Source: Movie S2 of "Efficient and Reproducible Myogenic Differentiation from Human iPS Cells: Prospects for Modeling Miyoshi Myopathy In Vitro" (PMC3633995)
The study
The authors put a doxycycline-inducible MYOD1 gene (a master regulator of muscle fate) into human iPS cells with a piggyBac vector, giving "MyoD-hiPSCs". They switch the gene on, change the culture medium, and test what cell type forms and how it behaves, with a view to modelling muscle disease in a dish.

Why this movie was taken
It is a functional test of the cells at about day 14 of differentiation. Cultures were placed in a C-Dish and given electrical pulses of 100 V, 3 ms long, repeated at 1 s intervals. It is a single transmitted-light view with a pink cast; no fluorescent marker is shown. The vector also carries an mCherry reporter, but it is not displayed here. The burned-in label calls the filmed structure a myofiber derived from MyoD-hiPSCs. The iPS clone, frame rate and scale are not stated, there is no clock, and pulses are not marked on screen.

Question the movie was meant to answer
How do the differentiated cells behave during electrical stimulation, which parts of the field respond, if any, and with what timing?

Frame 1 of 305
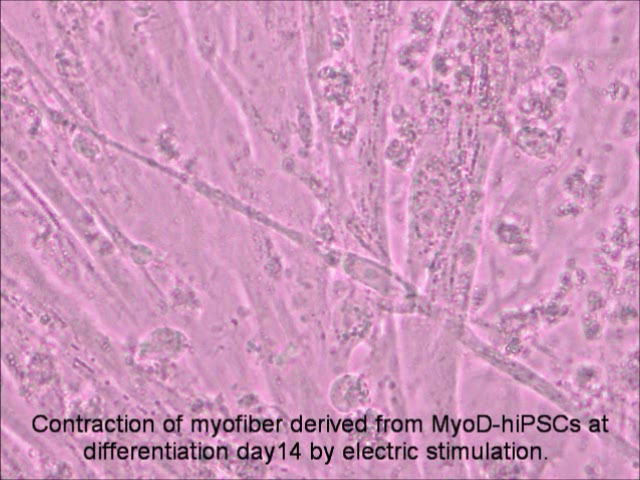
By day 14, forced MYOD1 expression has probably pushed many of these former iPS cells into the muscle programme, in which cells leave the cell cycle, elongate, may fuse, and assemble sarcomeres. The best muscle candidate is a long, slender cell that spans the culture obliquely, with a wider segment holding an oval, nucleus-like body near where it crosses other cells. Parallel spindle-shaped cells lie beside it, over broad, flat cells that may be less differentiated. Rounded, granular cells and clusters are probably dying or poorly attached. Neither striations nor multiple nuclei can be made out clearly, so shape alone does not prove a mature fibre.

In working skeletal muscle, a brief field pulse depolarises the membrane, voltage-sensing Cav1.1 opens RyR1 on the sarcoplasmic reticulum, and released calcium lets myosin pull on actin. SERCA then pumps calcium back, and the cell relaxes. Pulses 1 s apart should leave time for separate twitches, so the experiment tests whether this whole chain exists and which cells have it. Cells without it should move only if neighbours tug them.

The long cell looks extended and fairly straight, consistent with rest under tension, but one frame cannot show whether a pulse has just arrived.

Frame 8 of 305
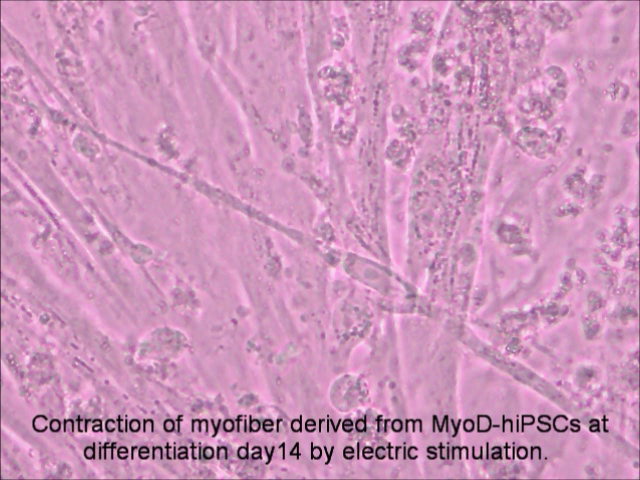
A small contraction is under way, not in the long cell but in the granular, elongated cells that cross it beside its nucleus-containing segment. Those cells slide toward the crossing while cells just beyond it move the opposite way, so tissue is being drawn together there. That convergence is what crossbridge shortening should produce, and a shift of the dish could not do it because the debris-strewn area beyond the crossing stays still.

The long cell is moved rather than seen to shorten. Its nucleus-containing segment is nudged by the crossing cells, and from frame 5 its slender arm starts to shift sideways together with the flat cells around it. The displacements are tiny, a few per cent of a nucleus's width, which makes them easy to miss by eye. The first frame probably already caught part of the rise. One event cannot tell a pulse-driven twitch from a spontaneous one.

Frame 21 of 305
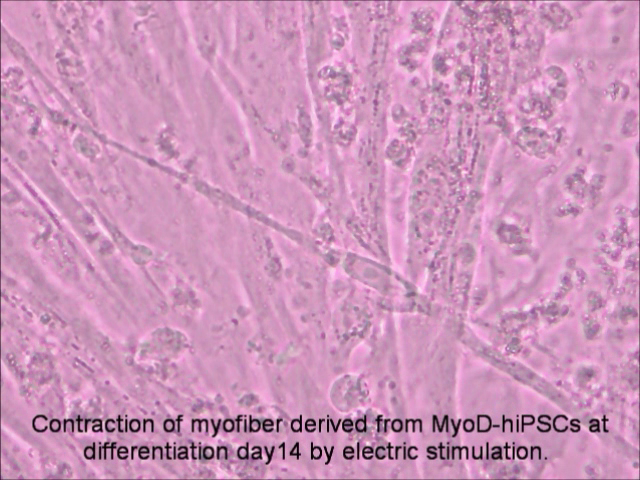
The crossing cells are now relaxing, and a second, slightly later movement passes through the other side of the culture. The crossing cells slide back and are close to rest by frame 21, as expected when calcium is pumped away and crossbridges detach. Meanwhile the long cell's slender arm, the granular clump on it and the flat cells around it are carried sideways, away from the spindle cells. They peak at about frames 9 to 16 and are two-thirds of the way back by frame 21.

The arm and its surroundings move as a sheet, most strongly in the flat cells on the far side of the arm, so the long cell is probably towed by a contraction out of view rather than twitching itself. The lag between the two movements suggests a second contractile source that starts later or shortens more slowly. The parallel spindle cells move slightly too, and return.

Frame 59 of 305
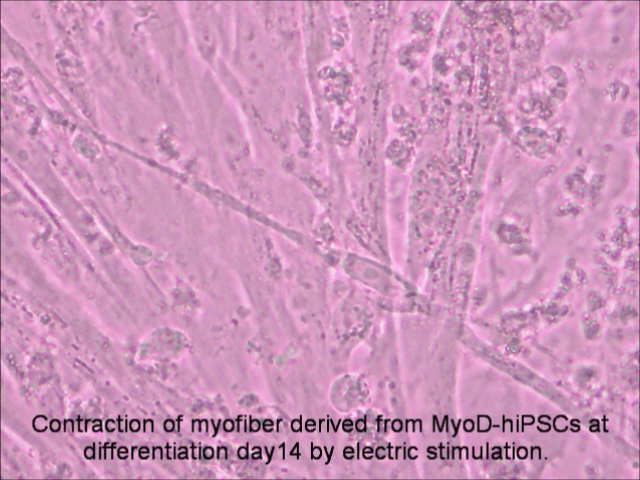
After a quiet stretch the crossing cells twitch again at frame 33, once more sliding toward the crossing, holding for about eight frames and returning to rest by about frame 53. The spindle cells make a small matching movement. The onset comes about 30 frames after the first twitch, which is 1 s if the movie plays at 30 frames per second, the spacing expected of the pulses. The cells rest between the two, so each twitch is separate, with calcium cleared in time for the next.

This time the long cell's arm and the flat cells around it barely move, although the long cell's nucleus-containing segment is still nudged by its crossing neighbours. The large sideways pull on the arm therefore does not simply follow the crossing cells. It probably needs a second contractile source that did not answer this time, because its membrane missed threshold or its calcium release failed.

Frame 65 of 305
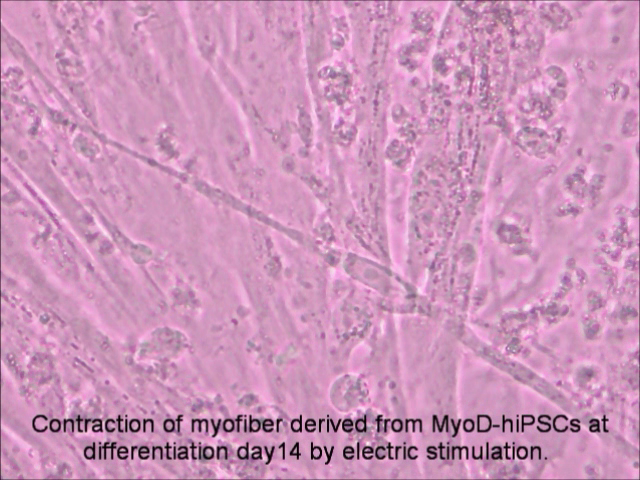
A third twitch begins in this interval. The crossing cells step toward the crossing at frame 61 and further at frame 65, while the long cell's nucleus-containing segment is nudged with them. The spindle cells start to move at the same time, and by frame 65 the arm and the flat cells around it have begun to be drawn sideways.

The onset is again about 30 frames after the last one, so three evenly spaced contractions now point to pacing rather than chance activity. Because distant cells that share no obvious contact start together, a field pulse reaching all of them is a better explanation than one cell exciting the next. The pulses themselves are not marked, and the images refresh only every fourth frame, about 0.13 s at 30 frames per second, so the delay from pulse to shortening cannot be resolved.

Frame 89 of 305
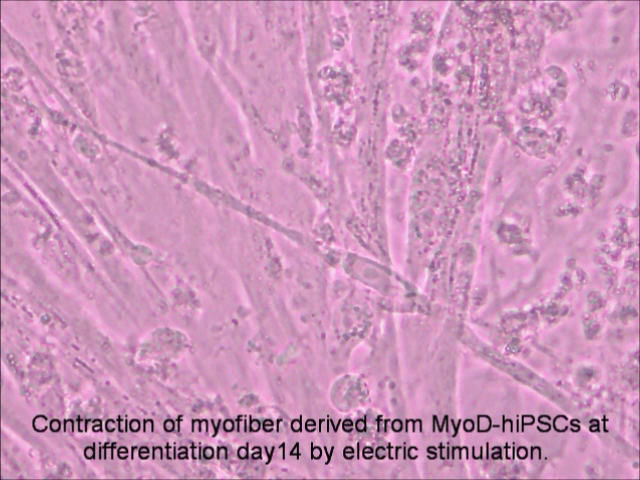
The third twitch runs its course. The crossing cells are at their peak from frame 65 to 68 and back near rest by about frame 80. The long cell's arm, with its granular clump and the flat cells around it, is drawn strongly sideways, peaks at frames 69 to 76, and recovers by about frame 88. As in the first event, this second movement peaks roughly one image refresh later than the crossing cells, about 0.13 s at 30 frames per second.

The arm responded to the first and third events and hardly to the second. The source of that pull is therefore probably following every other pulse, while the crossing cells follow each one. An incompletely recovered membrane, a stimulus close to threshold, or calcium stores that refill slowly could each produce this. The spindle cells make a modest movement and return. All groups are quiet again at the end, so none is in contracture.

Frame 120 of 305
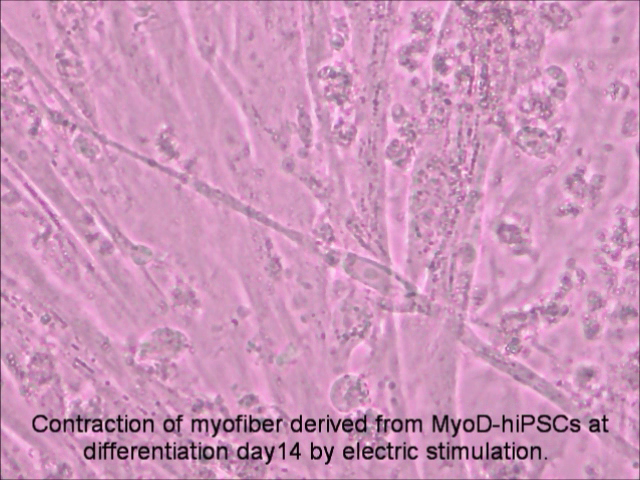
The crossing cells twitch a fourth time at frame 93, about 30 frames after the third, and relax by about frame 112. The spindle cells give a small movement in step with them. The long cell's arm and the flat sheet around it scarcely shift, so the larger sideways pull is skipped again.

That makes the alternation clear so far: strong, weak, strong, weak on the arm, against a twitch every time in the crossing cells. The two regions share the same pulse train, so the difference lies in the cells, through threshold, orientation to the field or how fast calcium stores recover. In other human iPSC-derived myotubes, field pulses at 0.33 to 1 per second reliably evoke contractions (PMC7712960), which is the behaviour the crossing cells show here. From about frame 112 to 120 everything is at rest, so the twitches are separate and tension does not build up.

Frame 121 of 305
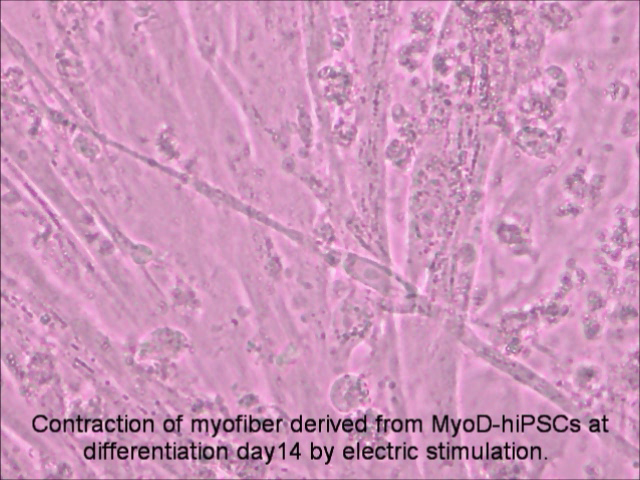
A fifth twitch starts in this single frame. The crossing cells jump toward the crossing, the long cell's nucleus-containing segment is nudged with them, and the rounded-tip spindle cell begins to move along its axis. The timing, close to 30 frames after the previous onset, fits the same regular pulse train. The slender arm has barely started.

Contrast also changes across the whole field in this frame, which is a recording effect, but the cell movements are not: they are directed, while the area beyond the crossing keeps its position. A jump this large between two successive frames fits the fast phase of a twitch, when released calcium has exposed actin and crossbridges pull together. The image refreshes only every fourth frame, so the true rise may have taken up to about 0.13 s at 30 frames per second. Whether the arm is pulled strongly this time will test the alternation.

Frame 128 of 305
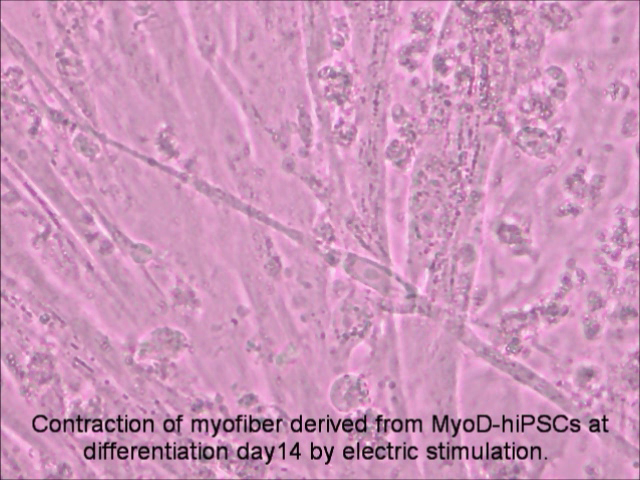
The fifth twitch builds. By frame 125 the crossing cells have reached full displacement, and the long cell's arm with its flat surroundings is being drawn sideways, so the source that skipped the fourth pulse has answered again, as alternation predicts.

The spindle cells are also moving, and a little further than in earlier twitches: the rounded tip is drawn along its axis, away from its fine process, by more than in any twitch before this. The movement grows in two steps, at frames 121 and 125, rather than all at once. Either these cells are shortening harder this time, or a neighbour that was quiet before is starting to pull on them. The cells beyond the crossing that carry rounded debris remain still, so force is confined to the crossing cells, the flat sheet and the spindle group. At 30 frames per second all this takes about a quarter of a second.

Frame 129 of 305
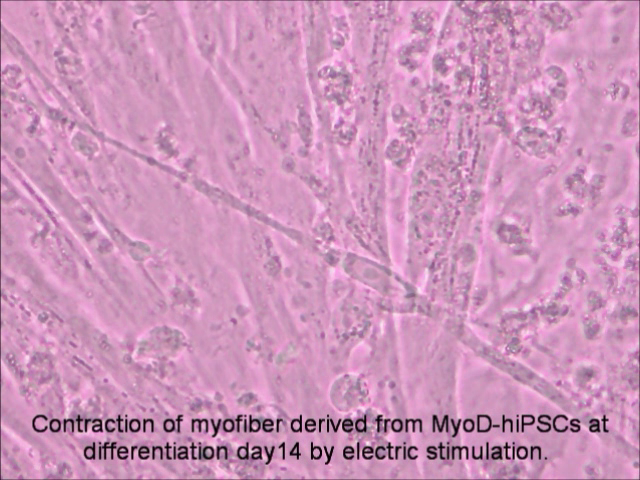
A much stronger contraction now seizes the spindle region. In this one frame the rounded-tip cell, its slender neighbour, the granules in the broad cell and the rounded cells nearby are all drawn along the spindle axis, away from the tip, by more than twice the distance of any earlier twitch. The pull rides on the twitch that began eight frames earlier, so it is a late, powerful second phase rather than a start from rest. The fine process beyond the tip moves less at its far end, so it is stretched.

The long cell is moved too: its arm shifts further sideways, and its nucleus-containing segment swings back toward the arm. The crossing cells have already begun to relax, so the sources are separate. Because the whole region moves together right up to the edge of view, the main force probably comes from a large fibre beyond it, recruited this time though not in the earlier twitches. The spindle cells may be partly towed.

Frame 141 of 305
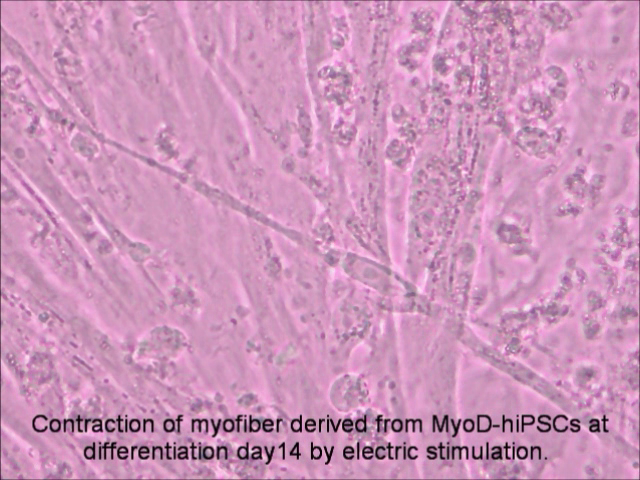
The large contraction peaks and starts to relax within this interval. The spindle cells are drawn slightly further until about frame 134, then move back in steps toward the tip, and by frame 141 the rounded tip has recovered about a third of its peak displacement. The long cell's arm is returning faster and is about half recovered, and the crossing cells have already reached rest.

A fast rise followed at once by a graded return is what calcium release and reuptake would produce, with stretched attachments helping the recoil. It argues against a slipped attachment or the release of an earlier contraction, neither of which should reverse. The different return rates support more than one contractile source: a quick one in the crossing cells and a stronger, slower one acting on the spindle side. Slow calcium removal, slow crossbridge detachment or simply a larger pull could each lengthen that relaxation.

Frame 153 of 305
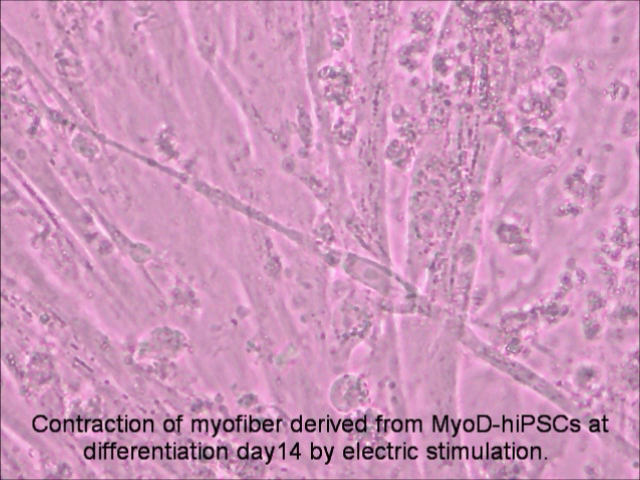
The spindle cells continue to relax, clearly and quickly. The rounded tip, the slender neighbour and the granules in the broad cell slide back toward the tip, and by frame 152 the tip has recovered more than half of its peak displacement. The arm of the long cell is nearing rest.

At frame 153 the next twitch arrives. The crossing cells step toward the crossing again, the long cell's nucleus-containing segment is nudged with them, and the tip of the spindle cell is pulled a short way back before its relaxation has finished. The onset is again about 30 frames after the previous one, so the pulse train appears to continue unbroken through the large contraction. The spindle group can therefore be pulled again while still partly displaced: its tension was outlasting one pulse interval, a first step toward summation, though the pull may again come from a neighbour.

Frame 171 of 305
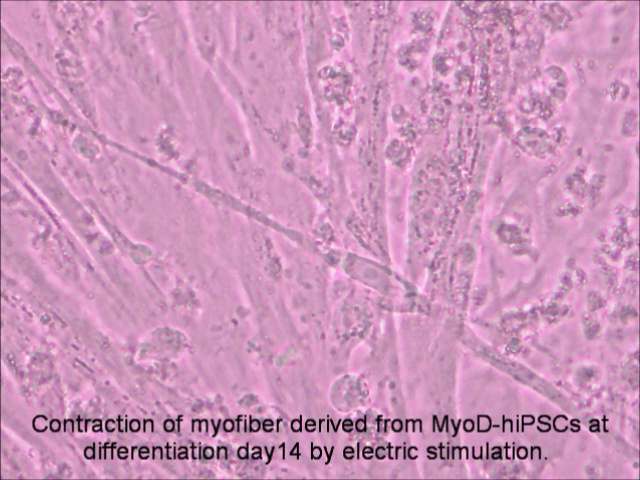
The sixth twitch plays out on top of the spindle cells' recovery. The crossing cells hold briefly and are back near rest by about frame 170. The rounded tip, tugged again at the start, resumes its slide toward the tip, and by frame 171 little of the large displacement remains. The arm of the long cell and the flat sheet around it make no new sideways movement, so the alternating source skips this pulse as it skipped the second and fourth.

The great spindle contraction does not repeat either. Since a pulse was evidently delivered, its source must be less reliable still than the alternating one. Calcium stores emptied by the large release, or a membrane close to threshold, could explain a cell that answers only occasionally. A spontaneous contraction that happened to coincide with a pulse is also possible, as the record holds only one such event.

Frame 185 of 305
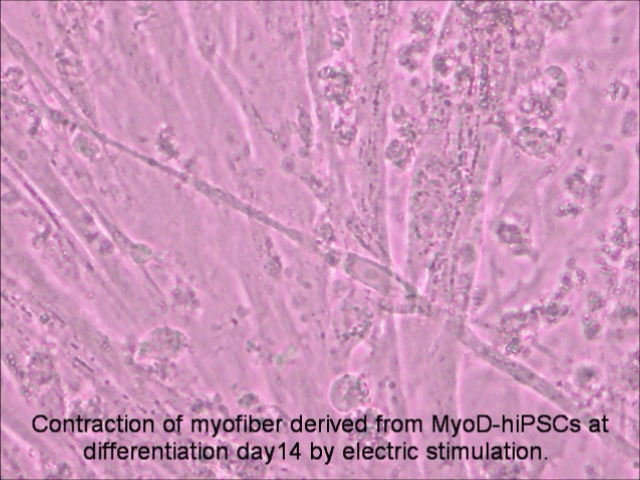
The spindle cells finish relaxing. Between frames 171 and 180 the rounded tip and the granules in its broad neighbour return to almost exactly where they were before the large contraction. Full recovery about 50 frames after onset, roughly 1.7 s at 30 frames per second, rules out a lasting shift in attachment and confirms a reversible contraction with slow relaxation.

At frame 181 the seventh twitch begins. The crossing cells step toward the crossing, the nucleus-containing segment of the long cell is nudged, and the spindle cells move slightly. By frame 185 the arm and its flat surroundings are being drawn sideways again, as expected of a source that answers every second pulse. All groups thus remain excitable after the large contraction, so it did not exhaust or damage them.

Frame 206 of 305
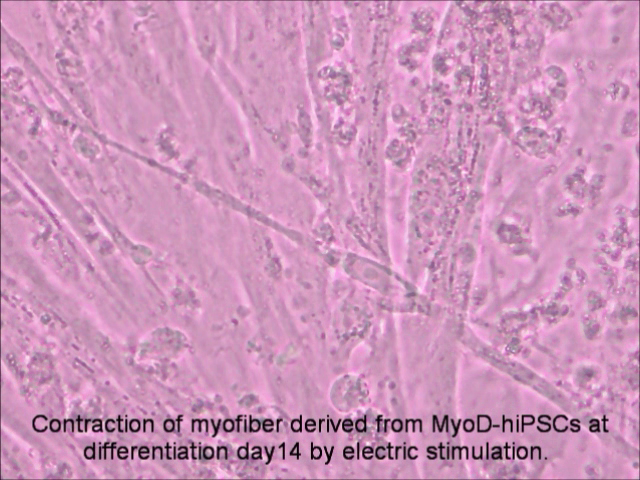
The seventh twitch peaks and relaxes. The crossing cells are at full displacement from frame 185 to 188 and near rest by about frame 200. The arm of the long cell, the clump on it and the flat sheet follow one image refresh later, peaking at about frames 189 to 196 and recovering by about frame 206. The rounded tip and its neighbours move by about the same small amount as in the earlier strong twitches and return.

The arm has now been pulled strongly on the first, third, fifth and seventh twitches, so two-to-one following is well supported for that source. The large spindle contraction, in contrast, has not come back. The modest spindle movement has a size and timing close to the first and third events, so it is probably the ordinary response, partly towed by the flat sheet, and the fifth was the exception.

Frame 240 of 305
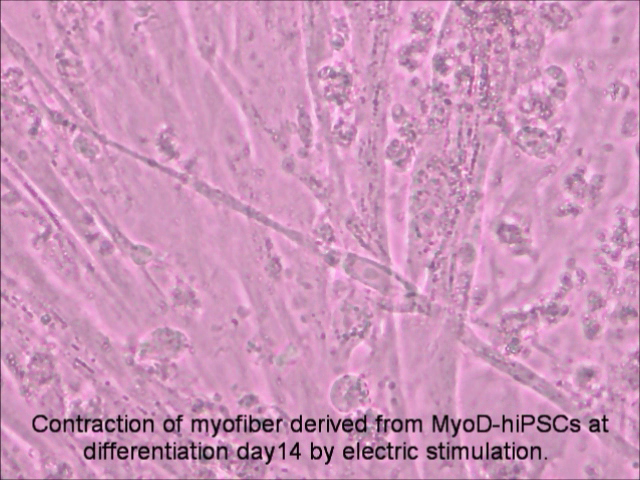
The eighth twitch occurs in this interval. The crossing cells begin to move at about frame 209, are at full displacement by frame 213, and relax to rest by about frame 236. The spindle cells make a small movement in step, and the nucleus-containing segment of the long cell is nudged. The arm of the long cell and its flat surroundings barely respond, so the alternation holds.

The crossing cells have now contracted with nearly the same amplitude at every interval, showing reliable excitation, calcium release and relaxation and no sign of fatigue over eight pulses. In cultured C2C12 myotubes stimulated with 3 ms pulses about 1 s apart, contractions likewise keep step with the pulses (PMC3534077). Here the link to pulses rests on the regular 30-frame spacing, because no marker is shown. Everything is quiet again by frame 240.

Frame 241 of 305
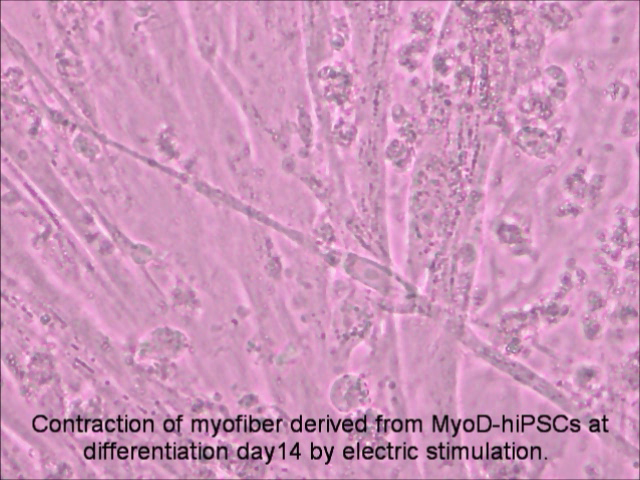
The ninth twitch starts in this frame. The crossing cells jump toward the crossing, carrying the granules there in a common direction. The nucleus-containing segment of the long cell is nudged toward the crossing and the rounded tip moves a little along its axis. A general sharpening of the picture accompanies it, but this cannot account for directed movement confined to some cells while the area beyond the crossing stays in place.

The timing again fits one pulse every 30 frames. As in the seventh twitch the arm of the long cell has hardly moved at the onset. Its source usually needs another image refresh or two to develop its pull, perhaps because it shortens more slowly or has a longer compliant connection to the arm. If strict alternation holds, a strong sideways pull on the arm should follow, because this is an odd-numbered twitch.

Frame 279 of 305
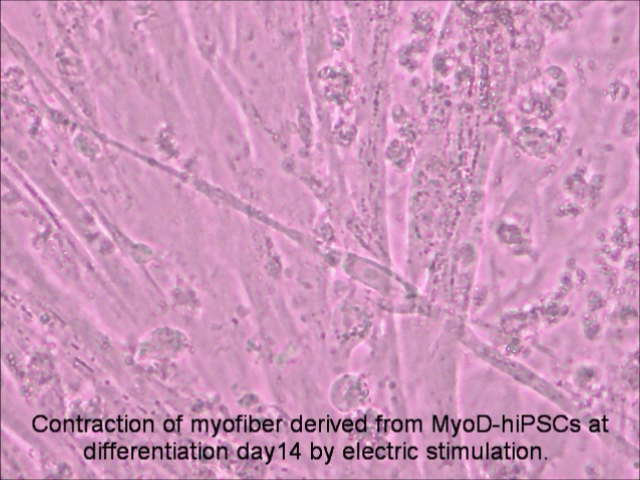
The ninth twitch completes in the crossing cells, but the expected strong pull on the arm does not come. The arm and the flat sheet barely move through frames 241 to 268, so their source has failed on two pulses running. Strict alternation is therefore broken. The source seems to be near a threshold, or recovering at a variable rate, rather than locked to a two-pulse cycle.

The tenth twitch then begins. The crossing cells start at about frame 269 and are fully displaced by frame 273, and this time the arm, its clump and the flat sheet are drawn strongly sideways by frames 277 to 279. The sequence for that source is thus four responses to alternate pulses, then a three-pulse gap. A stimulator that reversed polarity on each pulse could explain the alternation, but it fits this change poorly, because the response has moved from odd to even pulses. The spindle cells move modestly each time.

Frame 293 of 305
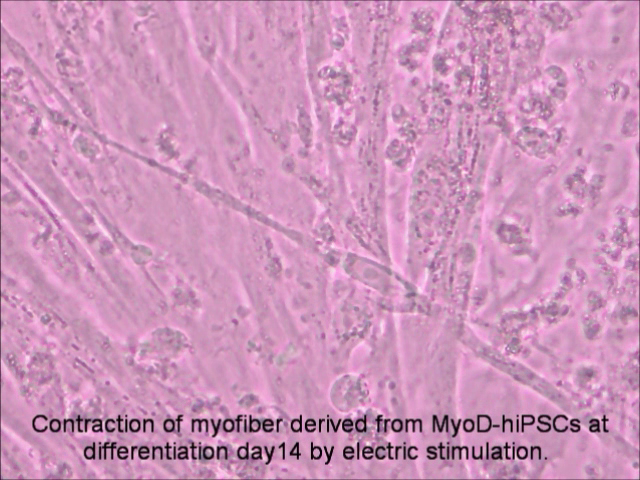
The tenth twitch relaxes. The crossing cells, fully displaced at frame 279, slide back and are close to rest by frame 293. The arm of the long cell, its granular clump and the flat sheet reach their peak slightly later, at about frames 281 to 284, and have nearly returned by frame 293. The rounded tip and its spindle neighbours also ease back from a small displacement.

The order matches the earlier strong events: crossing cells first, arm later on both rise and fall. Because each group regains its starting position, both movements are reversible contractions, and a half-second relaxation at 30 frames per second leaves a rest before the next pulse. The long cell itself still gives no clear sign of shortening: its arm moves with the flat cells around it and its nucleus-containing segment with the crossing cells, which suggests it is pulled from two sides.

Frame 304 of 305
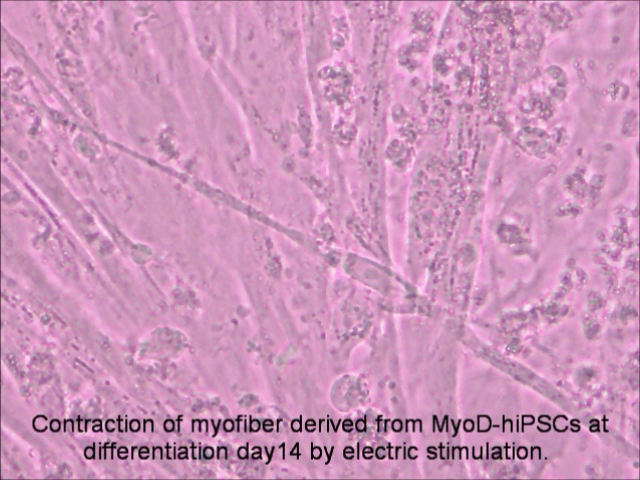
The cells rest, then begin an eleventh twitch at frame 301. The crossing cells step toward the crossing, the nucleus-containing segment of the long cell is nudged with them and the spindle cells move slightly, and all are still displaced when the movie ends. The arm has barely moved, but its strong pull normally appears later, so the ending is too early to tell whether its source answered.

The first twitch was already rising at the start and the eleventh begins at frame 301, ten intervals of about 30 frames. At 30 frames per second this is one contraction per second, so the crossing cells follow the pulses one to one if pulses came throughout. The flat sheet and arm answered only some pulses, and the spindle side contracted strongly once. The long cell, the early candidate, is moved by its neighbours and is not shown to contract. No stretch without pulses is included, so pacing is inferred from regularity.

